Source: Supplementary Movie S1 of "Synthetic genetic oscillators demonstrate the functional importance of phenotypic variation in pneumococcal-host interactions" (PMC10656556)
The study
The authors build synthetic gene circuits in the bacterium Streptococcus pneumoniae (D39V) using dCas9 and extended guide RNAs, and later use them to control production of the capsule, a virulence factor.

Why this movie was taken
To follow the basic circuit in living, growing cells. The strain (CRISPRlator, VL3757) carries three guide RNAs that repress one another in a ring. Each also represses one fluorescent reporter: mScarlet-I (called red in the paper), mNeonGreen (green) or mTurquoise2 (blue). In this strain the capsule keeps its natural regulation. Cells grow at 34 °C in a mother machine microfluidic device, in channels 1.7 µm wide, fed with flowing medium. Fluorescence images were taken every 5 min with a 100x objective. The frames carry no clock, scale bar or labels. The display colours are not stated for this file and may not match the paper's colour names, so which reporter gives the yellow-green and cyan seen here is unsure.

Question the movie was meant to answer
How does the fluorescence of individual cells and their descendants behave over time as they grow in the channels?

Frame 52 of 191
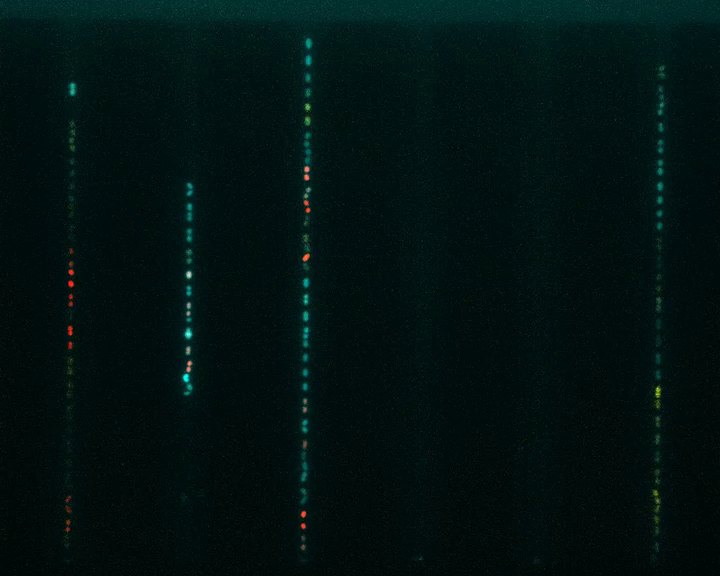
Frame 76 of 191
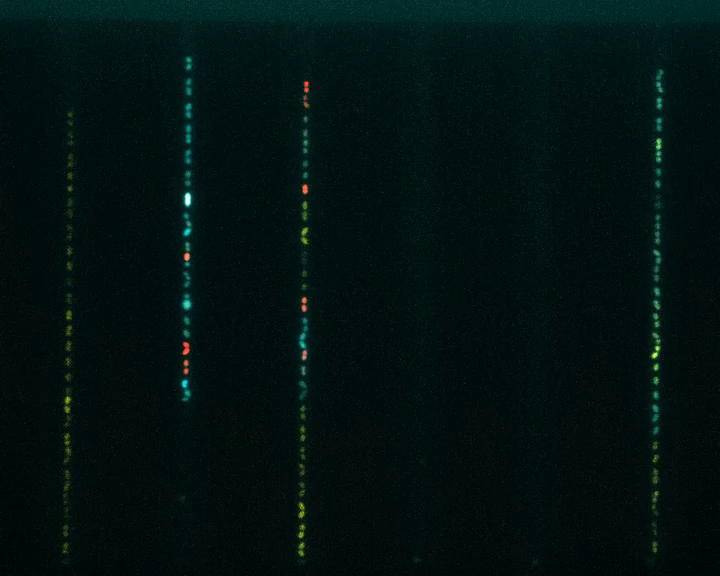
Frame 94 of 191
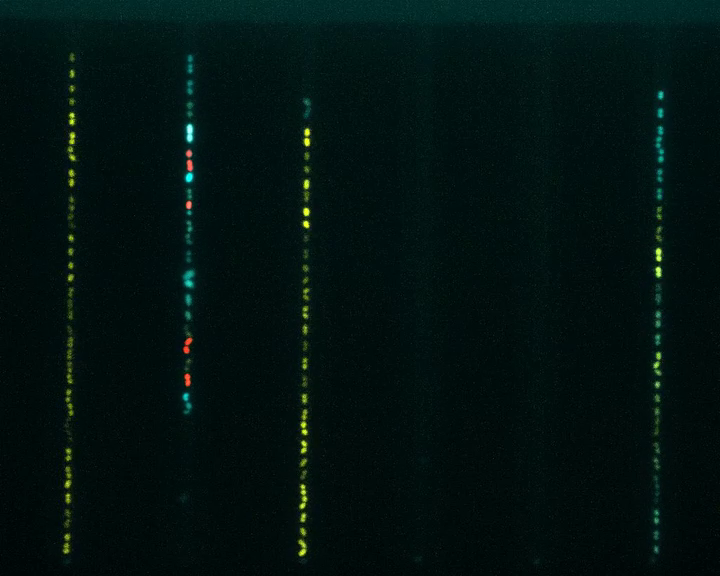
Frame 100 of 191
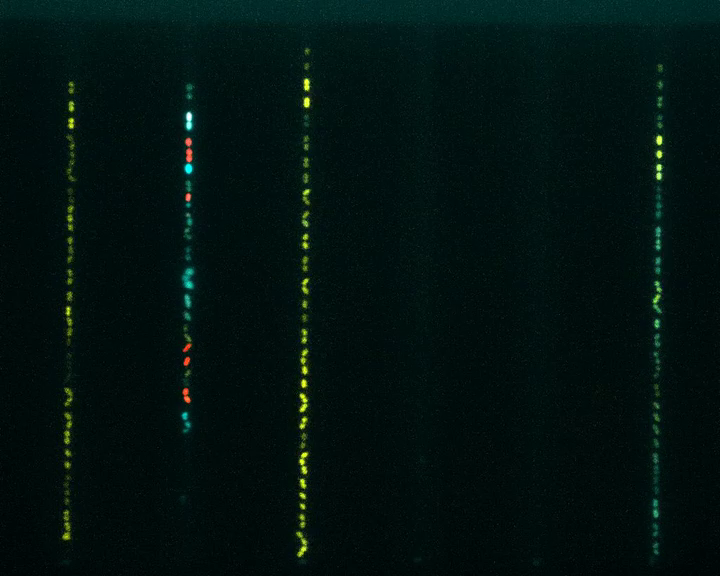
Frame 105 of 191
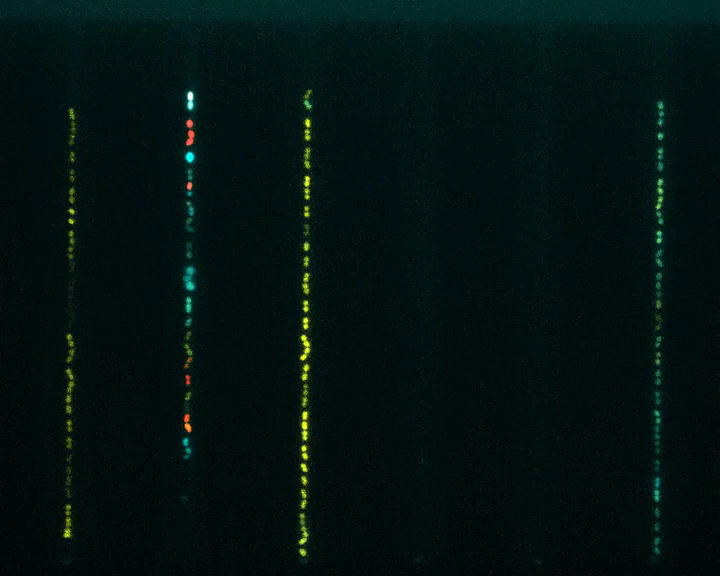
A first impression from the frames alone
Switching cells lose mScarlet-I faster than growth can dilute it. Seen: mScarlet-I cells become yellow-green, and the summed red signal falls about eight- to tenfold in some 40 min in the first and third channels. One second-channel cell loses about four-fifths of its red while its chain lengthens only about 15%. Non-switching mScarlet-I cells in the same field stay bright, which argues against simple bleaching. Known: division conserves summed stable protein, so dilution cannot lower the sum. Inference: mScarlet-I may be degraded, perhaps in a state-dependent way, or its fluorescence may be quenched or lost through damage. If real, one arm of the ring is read by a shorter-lived reporter, and phase lengths read from the three reporters are not comparable.

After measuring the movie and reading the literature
Red reporter fades faster than growth dilutes it
In one movie, some bacteria leaving their red state lose red glow faster than growth alone should dilute it, but the contrast setting exaggerates this, a second movie does not clearly repeat it, and the cause is untested.

First, the limits: the second movie does not clearly repeat the effect, and proteolysis, bleaching and other loss could not be separated without raw channels, a synthesis shut-off or varied exposure.

A cell that stops making a stable fluorescent protein should lose it only by growing: concentration falls, but the total across descendants stays constant. In 4 of 4 lineages that I followed (chosen because they faded), mScarlet-I does not behave that way on screen. In the third channel's closed-end group, red falls from 16,576 to 4,160 in six frames while length grows about 16%; a first-channel pair loses 7.4-fold in ten frames, its whole clone 2.6-fold in nine. A hardly growing second-channel cell drops from 8,481 to 1,123 in five frames, and a neighbour follows. The cells remain visible and turn yellow.

The other reporters are the control. In tracked 30-minute windows of Movie S1, totals fell below 60% in 27 of 109 red, 7 of 352 yellow and 6 of 402 cyan windows. The windows overlap, and the median red window did not lose signal.

Much of the size is a display effect. Red spots are narrower than the other colours in the same cells, as a raised black point or gamma would give. Clipping yellow and cyan similarly makes 15 of 144 and 5 of 85 windows lose signal. After correction the single cell probably lost about two-fold, not eight-fold. Dilution alone would need an offset near 830 units, which the widths contradict (inference). In some bright yellow groups unmixing over-subtracts red, adding to apparent late loss.

Fig. 1e of the paper, from quantified images of one mother cell, shows red falling about 14-fold in 100 minutes when division would give about four-fold (by eye); another fall in that trace is slow. The text and supplement passages read do not comment.

The cause is untested. The strain descriptions read show no degradation tag. Red cells that stay bright do not exclude bleaching, because synthesis would hide it, and mScarlet-I3, a relative, bleaches quickly in bacteria. One non-dividing cell kept most of its red for 33 frames, but it is partly saturated. In Movie S2 about 30 of 605 red windows lose signal, against 8 of 319 yellow and 12 of 412 cyan, and fewer than clipped yellow or cyan. Its stamps imply half as many exposures per hour, which would fit bleaching, but strain and contrast differ too.

I confirm the displayed loss in Movie S1 and hold the interpretation as partly supported: about 60% that some excess is real, the eight-to-ten-fold size not trustworthy, state-dependent degradation not shown. Red phase lengths may not be directly comparable with green and blue.

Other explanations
1. Display clipping plus dilution explains all (about 40%). For: narrow red spots; clipped yellow and cyan also lose signal (15 of 144, 5 of 85); no clear excess in S2. Against: the offset cell C needs, 27 of 109 red windows, and Fig. 1e.
2. Photobleaching (about 22%). For: mScarlet-I3, a relative, bleached quickest of the red proteins compared in bacteria; S2 apparently has half as many exposures per hour and loses less; continued synthesis would hide bleaching, so bright non-switching cells do not exclude it. Against: one non-dividing red cell fell only from about 9,900 (f77) to 7,700 (f110), but it is partly saturated and may still make protein.
3. Proteolysis (about 28%). For: loss mainly of red with little growth. Against: no protease test, no excess in S2.
4. Other damage or quenching (about 10%). Acidification or focus change would be expected to dim mNeonGreen too, but yellow rises in the same cells.
5. Lysis or replacement (<3%): cells followed frame by frame; lytA is deleted.

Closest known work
Nearest opened: PMC10656556 (source). Same: Fig. 1e plots steep red falls. Left as new: the comparison of summed red with growth and with the other reporters.
PMC7265303 (E. coli CRISPRlator, passages opened): several of its CRISPRi circuits use degradation-tagged reporters to speed turnover. Differs: tagged reporters, E. coli.
PMC12002091 (passages opened): in E. coli, mScarlet-I3 bleaches quickest (half-time 0.4 s, mCherry 3.6 s). Differs: I3 variant, bleaching assay.
PMC12211083 (ClpXP in S. pneumoniae D39V, seen in a check, not opened): a possible protease route only.
Searches returned no report, in the titles and openings shown, of untagged mScarlet-I being lost in pneumococcus.

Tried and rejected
Lysis, replacement and focus change: rejected by frame-by-frame following and rising yellow. Yellow leaking into red: removed by unmixing, but red went negative in bright yellow groups (to about -2,400), so unmixing over-subtracts there and somewhat exaggerates late red loss in the third channel. Automatic flow tracking failed near the first channel's closed end; hand-set windows were used there. The background fraction at zero could not fix the black point; spot width and matched clipping were used. The persistent red cell is not accepted as proof against bleaching; its automatic trace was unreliable before f74 and after f113. A non-growing yellow group also lost some signal, 20,495 (f114) to 15,801 (f156). A first S2 width script ran out of memory and was redone.

